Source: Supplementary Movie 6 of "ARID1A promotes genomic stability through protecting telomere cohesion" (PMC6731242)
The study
The authors work with human ovarian clear cell carcinoma lines with or without ARID1A, a chromatin-remodelling (BAF complex) subunit often mutated in this cancer. They ask what ARID1A does in chromosome segregation and whether the cohesin subunit STAG1 is involved.

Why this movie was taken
It belongs to a set of three (Movies 4 to 6) comparing RMG1 cells with STAG1 knocked down, ARID1A-knockout RMG1 cells given wild-type STAG1, and ARID1A-knockout RMG1 cells given a GFP-tagged STAG1 without its nuclear localization sequence. By file order and description this is the third, the negative control for added STAG1. Red is SiR-DNA, a live DNA stain showing nuclei and chromosomes. The methods also mention Tubulin-GFP for microtubules, but no green is seen in the two frames checked. Single panel, widefield fluorescence, 20x objective, 37 °C and 5% CO2. Filming lasted 24 h; the clip was edited, and its frame interval, time span and scale are not given. Many frames are repeats (about 41 distinct of 400).

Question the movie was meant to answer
How do the chromosomes of these cells behave through mitosis when the added STAG1 lacks its nuclear localization sequence?

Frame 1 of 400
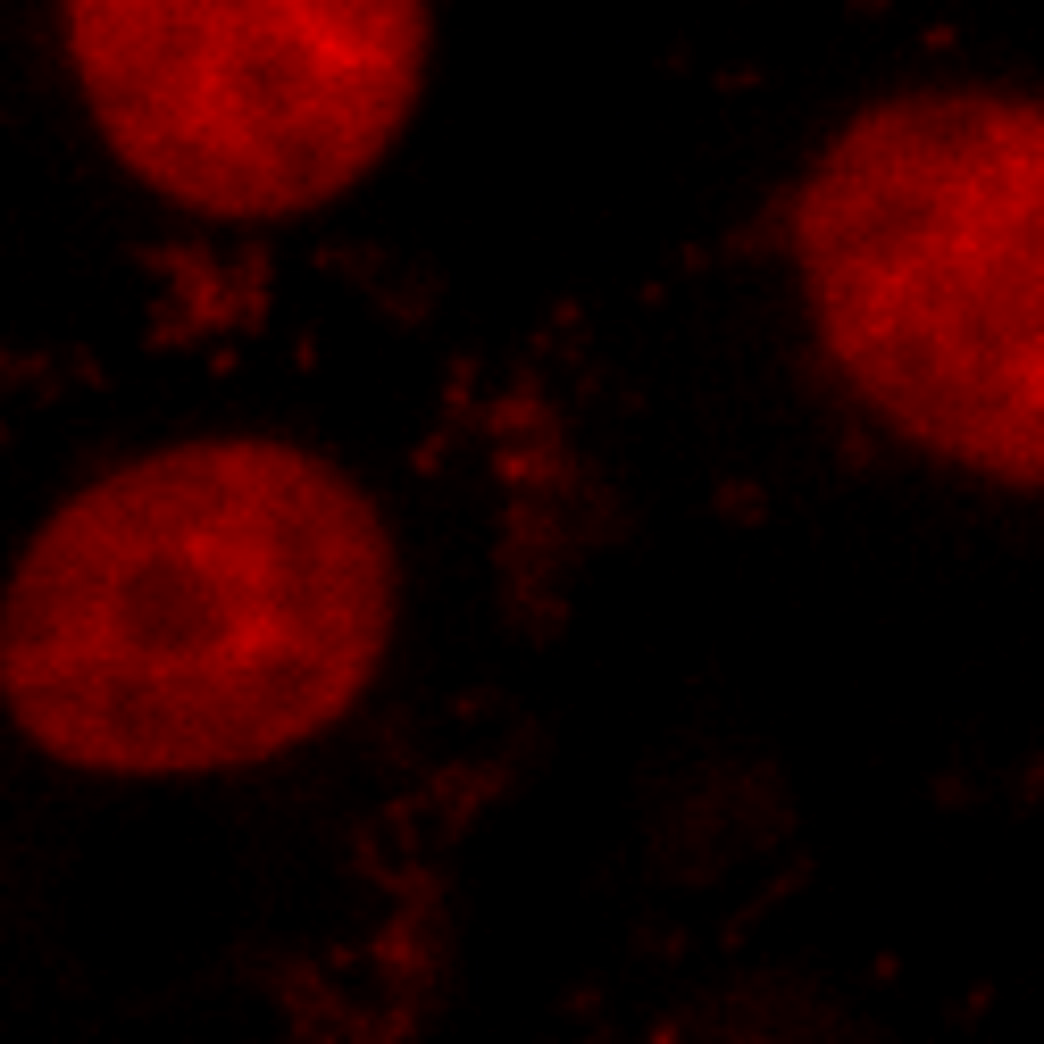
These are ARID1A-knockout ovarian clear cell carcinoma cells, all in interphase for now. SiR-DNA fills three smooth-edged nuclei with finely textured, decondensed chromatin, and no condensed chromosomes are visible. In the one nucleus that lies wholly in view, a rounded DNA-poor area is probably a nucleolus, which fits active interphase, although a DNA stain alone cannot separate G1 from G2. The faint clumps and specks between the nuclei are probably dye held in cytoplasmic organelles such as lysosomes or mitochondria; they are much dimmer than chromatin, so I would not read them as lost chromosomes.

In dividing human cells generally, cohesin rings hold sister chromatids together from S phase, with STAG1 or STAG2 as a subunit; STAG1 is especially linked to telomere cohesion. Chromosomes condense, align on the spindle and separate once cohesion is released. If sisters stay linked, anaphase can be delayed or leave DNA bridges, lagging chromosomes and micronuclei.

The experiment asks whether added STAG1 can change segregation without its nuclear localization sequence. That protein should stay mostly cytoplasmic in interphase, away from chromatin when cohesin loads, but its GFP is not visible here, so its location cannot be checked. The test begins when one of these cells enters mitosis.

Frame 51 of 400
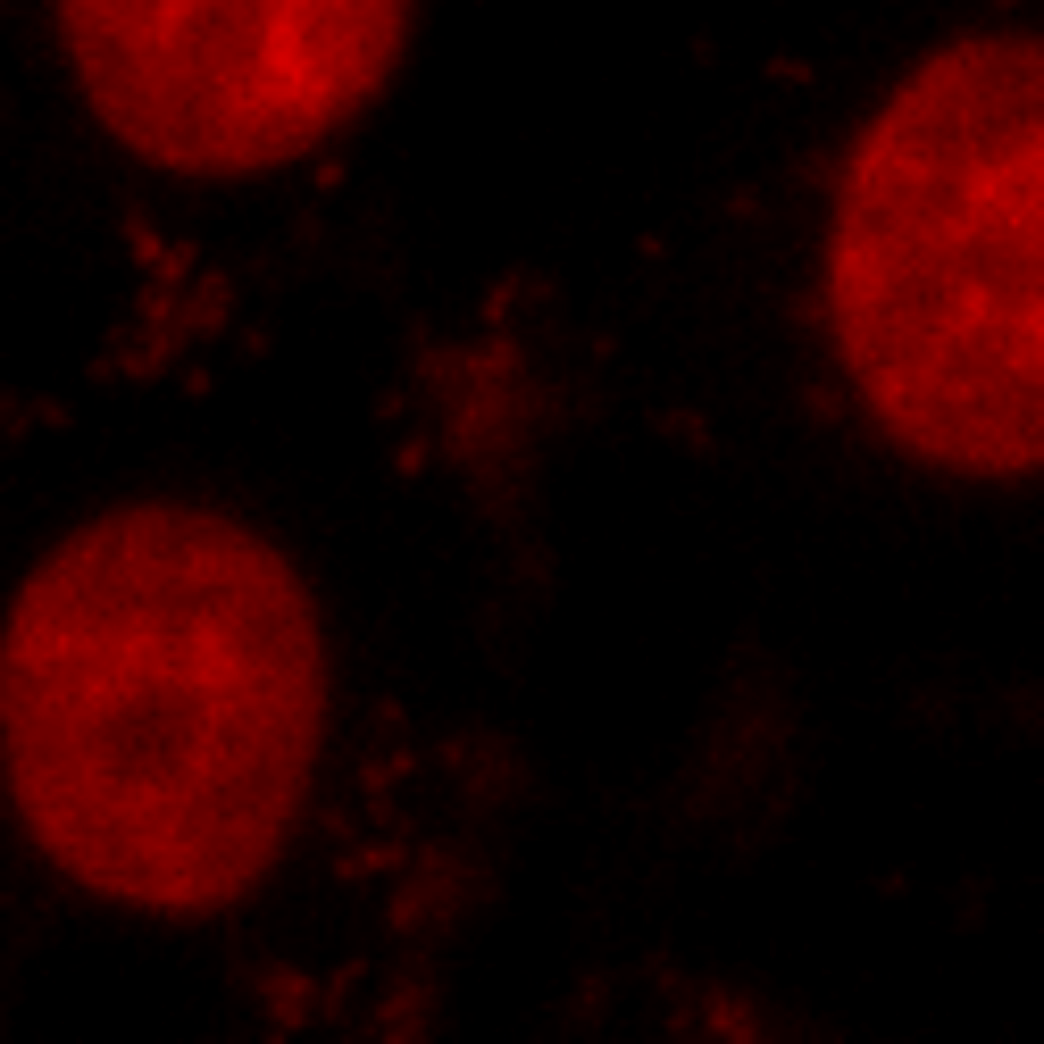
The cells are still in interphase, and the main activity is movement of whole nuclei. The nucleus with the visible nucleolus gradually turns by roughly 60 to 70 degrees. Its long axis swings, and the dense chromatin patch beside the nucleolus swings the same way, so the nucleus is mostly rotating as a unit rather than just changing shape. In other cultured cells, dynein on microtubules and actomyosin turn nuclei through LINC complexes in the envelope; probably something similar acts here, though no cytoskeleton is visible.

The SiR-DNA texture stays fine, the nuclear edges stay smooth, and the DNA-poor nucleolar area persists with softer contrast, perhaps from a focus change. Prophase would bring chromosome threads and nucleolar breakdown, so I see no mitotic entry yet. The dim cytoplasmic clumps shift and rearrange in loose groups between nuclei, which supports reading them as organelles. STAG1's effect on segregation remains untested.

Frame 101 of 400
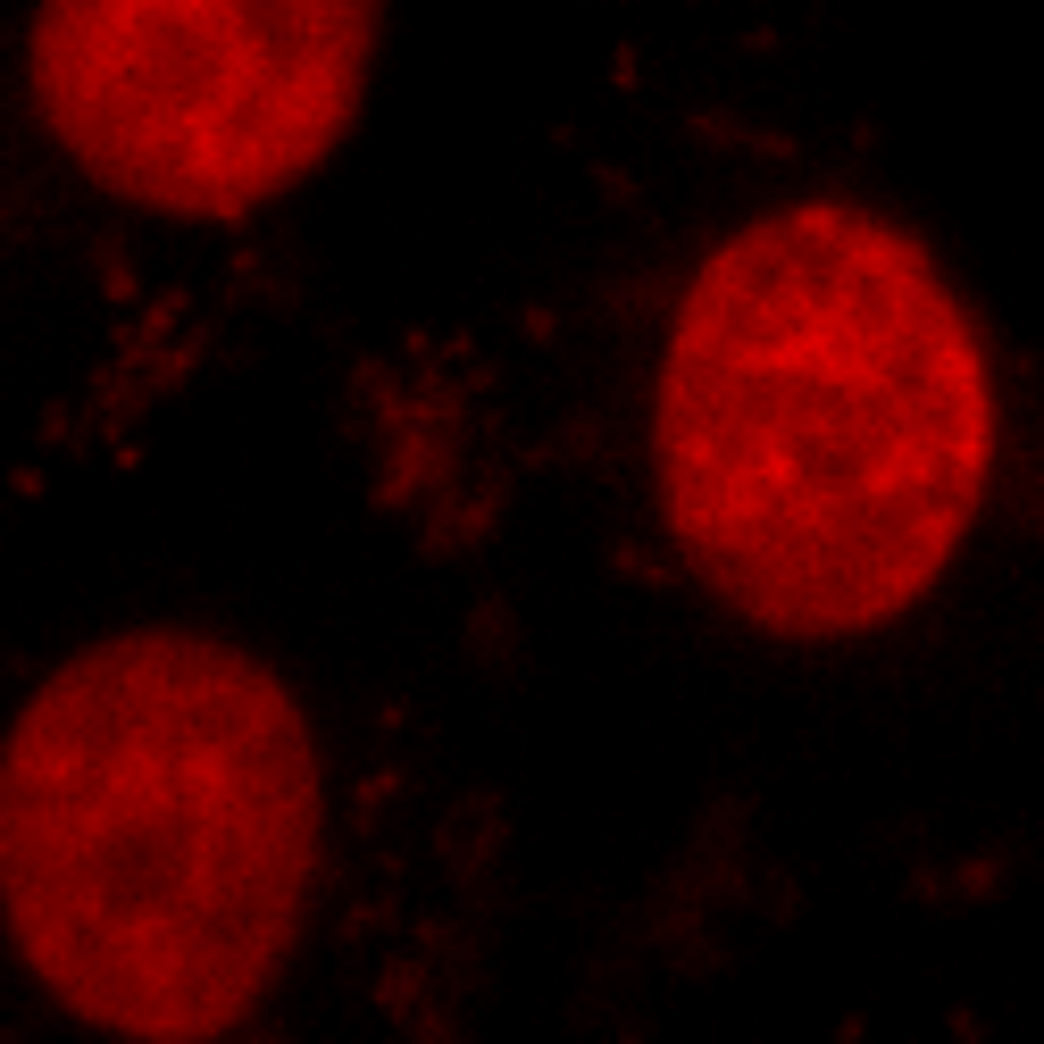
The cells remain in interphase, and the clearest activity is still nuclear movement, now mostly as translocation. The nucleus that was cut off at the edge travels by roughly half its width toward its neighbours and into full view, keeping a smooth oval outline, so its envelope is probably intact. The neighbours move little in that direction, which points to real cell migration or nuclear positioning; a shift at right angles to it is largely shared by the nuclei and is probably stage drift. The nucleus that rotated earlier now holds its orientation, with its nucleolar area still visible, so that turning was not continuous.

In the travelling nucleus, SiR-DNA brightens by about a fifth in the first half of the interval, more than in its neighbours, and then levels off. This happens as the nucleus leaves the edge of the view, so uneven illumination or focus could account for it; dye binding as chromatin compacts in late G2 is possible. Its texture coarsens only slightly, at the very end. No separate chromosome threads are visible, so I would not call mitotic entry; continued coarsening and loss of the nucleolar areas would support it.

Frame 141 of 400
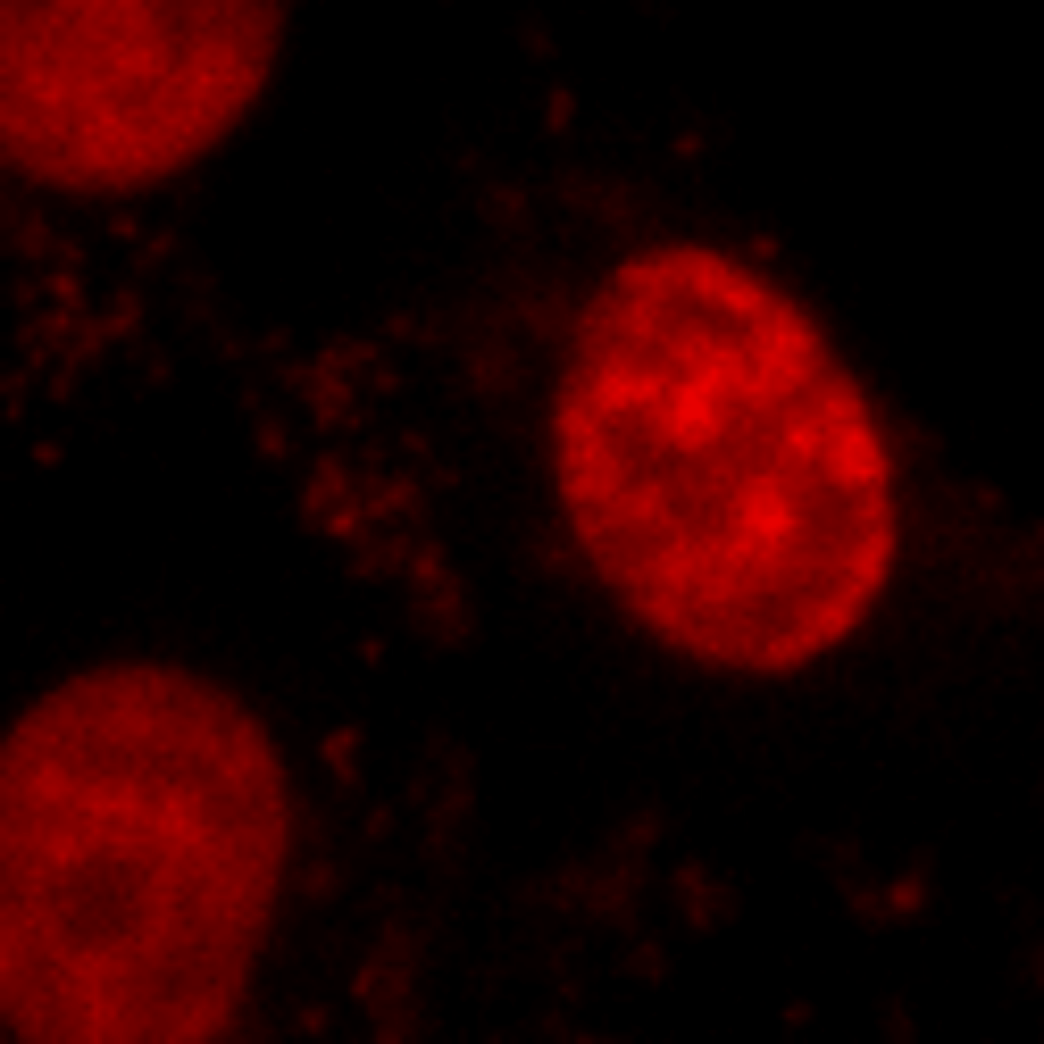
The cell whose nucleus moved into view is probably approaching mitosis, because its chromatin keeps reorganizing while its neighbours' does not. SiR-DNA gathers step by step into denser patches inside the nucleus and along its rim, with DNA-poor areas opening between them. The adjacent nuclei stay finely textured, so a field-wide focus change is less likely, although these cells may sit at different heights. In other human cells, condensin II begins compacting chromatin inside the intact nucleus in early prophase; something similar could be starting here.

I would still call this late G2 or earliest prophase at most. The outline stays smooth, so the envelope is probably intact. No separate threads are visible, and rounded DNA-poor areas that could be nucleoli persist. The nucleus also tilts by roughly 20 degrees, mostly late in the interval, and keeps moving. Part of that travel is shared with its neighbours, so drift contributes. Segregation remains untested.

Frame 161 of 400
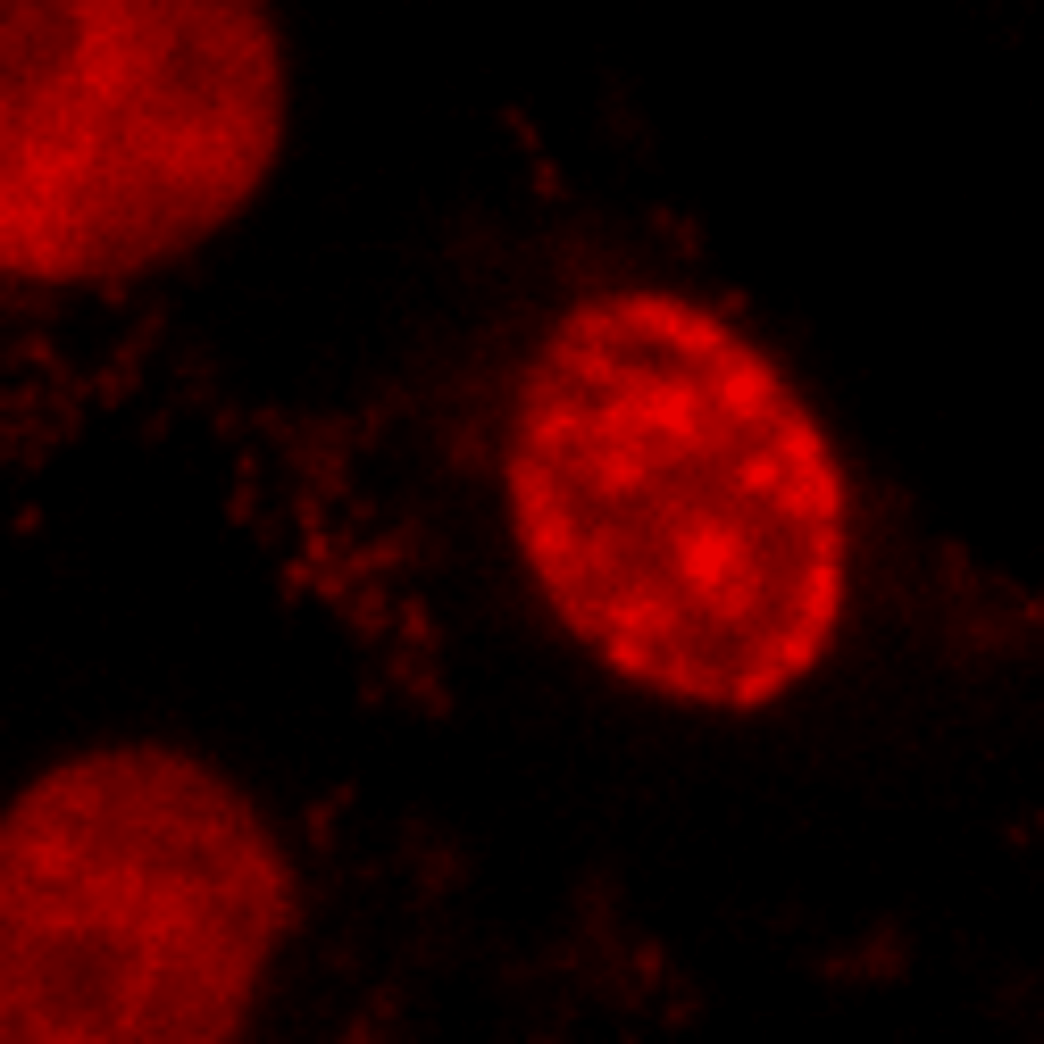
Chromatin in the cell nearing mitosis is compacting further, roughly in place. SiR-DNA separates into smaller, sharper clumps, with a more beaded rim and clearer DNA-poor spaces between. The largest dense patches keep their relative positions throughout, so local folding explains this better than large-scale rearrangement. The rim pattern probably reflects chromatin still tethered to the lamina and condensing against the envelope, as in early prophase of other human cells, where rising cyclin-CDK1 activity helps drive condensin II. The neighbours stay finely textured, although better focus on this nucleus could add some sharpness.

Early prophase is now more plausible, but entry is not certain: no separate threads are visible, and the smooth oval outline suggests an intact envelope. With little change in nuclear size, there is no sign of the shrinkage expected of apoptotic condensation.

All three nuclei move in a shared direction, partly drift, but this one also shifts toward its neighbours. Segregation remains untested.

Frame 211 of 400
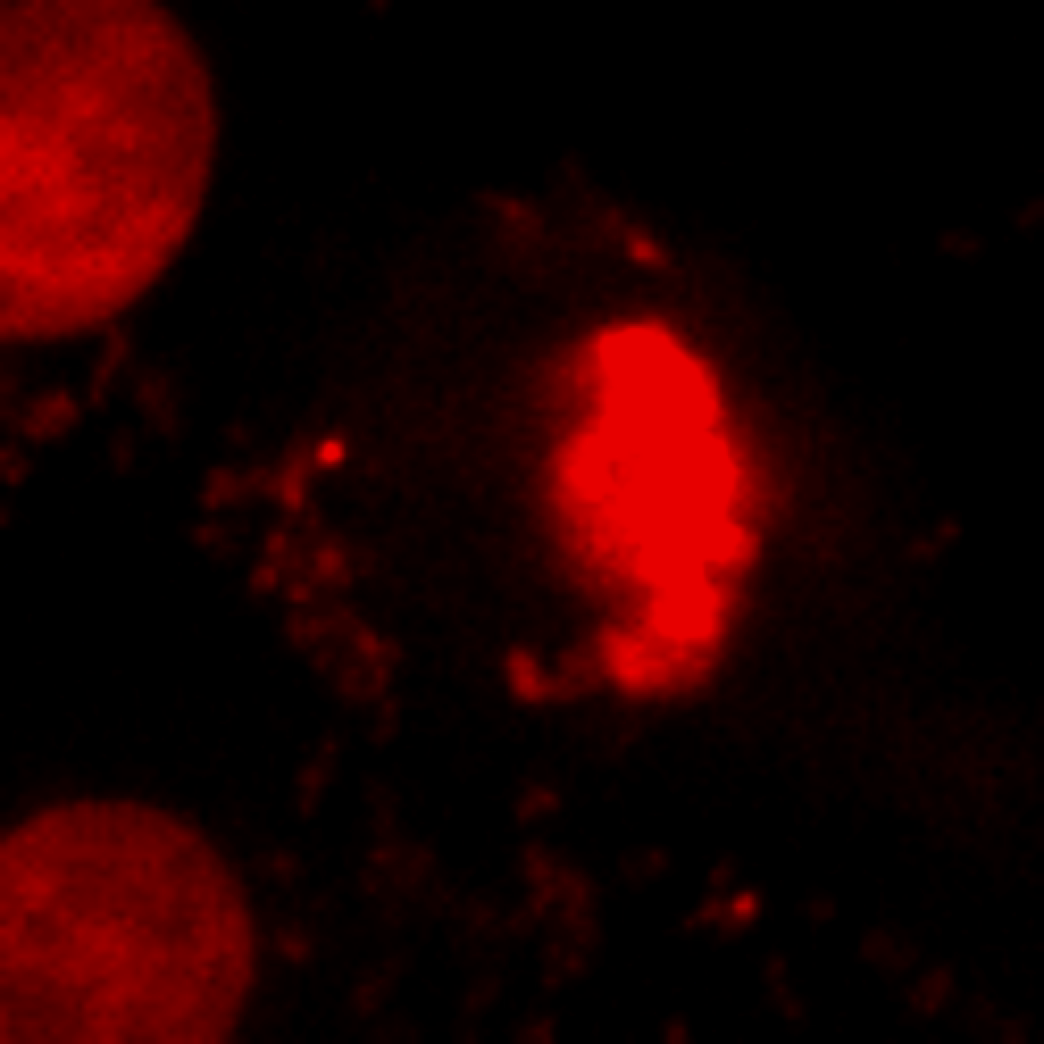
The cell has entered mitosis and is gathering its chromosomes into a plate, confirming that the earlier coarsening was prophase. First, chromatin condenses gradually into discrete clumps, mostly along the nuclear rim, while the interior clears, consistent with condensing chromosomes still tethered to the envelope. Then the smooth oval abruptly gives way to a compact, knobbly chromosome mass, so the envelope has probably broken down and spindle microtubules have gained access. The mass next narrows into an elongated plate, presumably through kinetochore capture and congression, though no spindle is visible.

Alignment is incomplete: a hooked piece of chromatin extends from one end of the plate, probably an uncongressed chromosome or a protruding arm. This is common in late prometaphase, so it is not yet a defect. SiR-DNA saturates within the plate, hiding individual chromosomes, and its blurred side may reflect tilt. Both neighbours remain in interphase. No sister separation is visible, so the segregation test is still ahead.

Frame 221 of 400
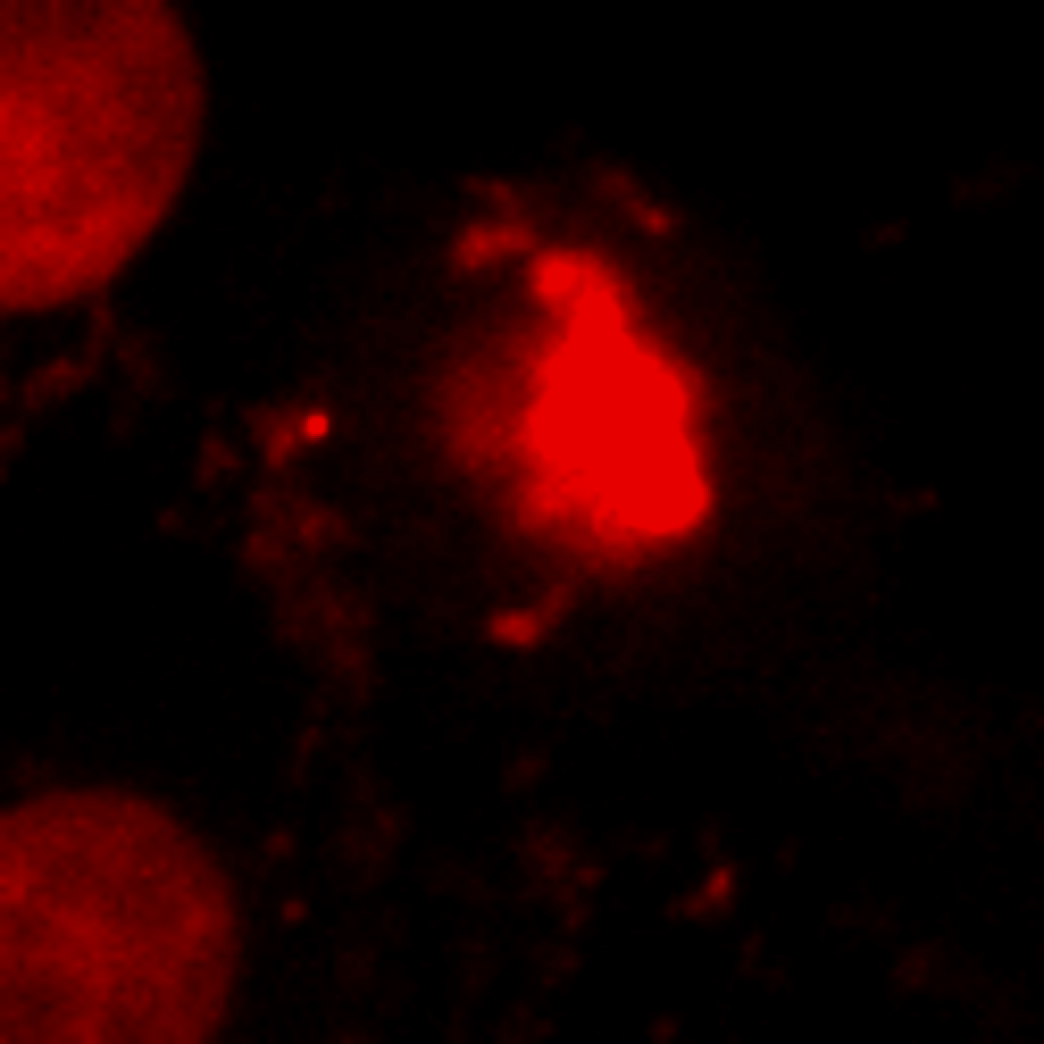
The chromosomes have not settled into a metaphase plate, and the cell is probably still in prometaphase. The elongated mass becomes shorter, broader and wedge-shaped, with a knob at its narrow end, so my "late" prometaphase reading may have been premature. Spindle rotation or tilt could produce much of this change, and the dim haze on one side is probably out-of-focus chromatin.

The hooked chromatin persists outside the mass, now joined by only a faint strand. After allowing for the drift shared with neighbouring nuclei, the main mass has moved away more than the hook has moved outward. The hook is therefore probably an uncongressed chromosome, perhaps near a pole or poorly attached, though a stretched arm is possible. A dim clump beyond the knob could be another, or dye-holding organelles.

In other cells, unattached kinetochores keep the spindle checkpoint active. No two separating chromosome sets are visible, so a bridge or anaphase defect cannot be called.

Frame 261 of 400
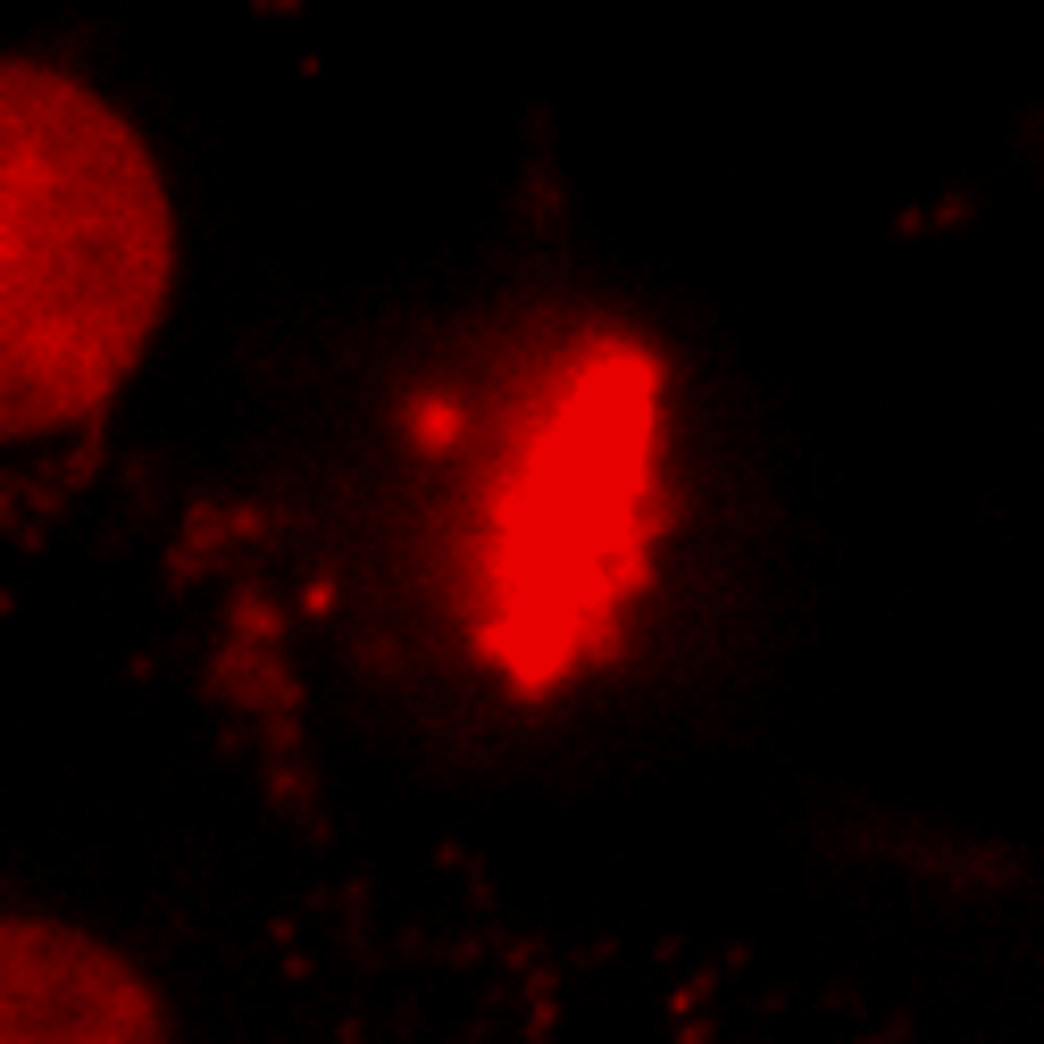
The cell organizes most of its chromosomes into a metaphase-like plate, but at least one chromosome probably remains off it. The wedge-shaped mass turns and then narrows into a longer band, consistent with congression and spindle reorientation. Meanwhile the faint dye haze in the cytoplasm changes from an angular to a rounder outline as the cell draws in its edges. This is mitotic rounding, which in other cells uses cortical actomyosin and osmotic swelling and gives the spindle room. The earlier hook is no longer separate; a dim extension briefly marks the plate's end before that end fills in, so it was probably drawn into the plate, though it could have left focus.

A different piece now lies to one side. It could be the dim clump I left undecided, but that clump would have had to cross about half a plate length in one step, so a chromosome coming into focus is equally possible. It appears first as a rod, then as a V pointing toward the plate, then as a rounder body somewhat nearer. The V resembles chromosome arms trailing a centromere, and the rounding may be an end-on view. It may be a polar chromosome congressing late, but its attachments cannot be seen.

The plate remains a single unit, presumably with the spindle checkpoint delaying anaphase. This is late alignment, not yet a segregation error, and one cell cannot tie it to cytoplasmic STAG1.

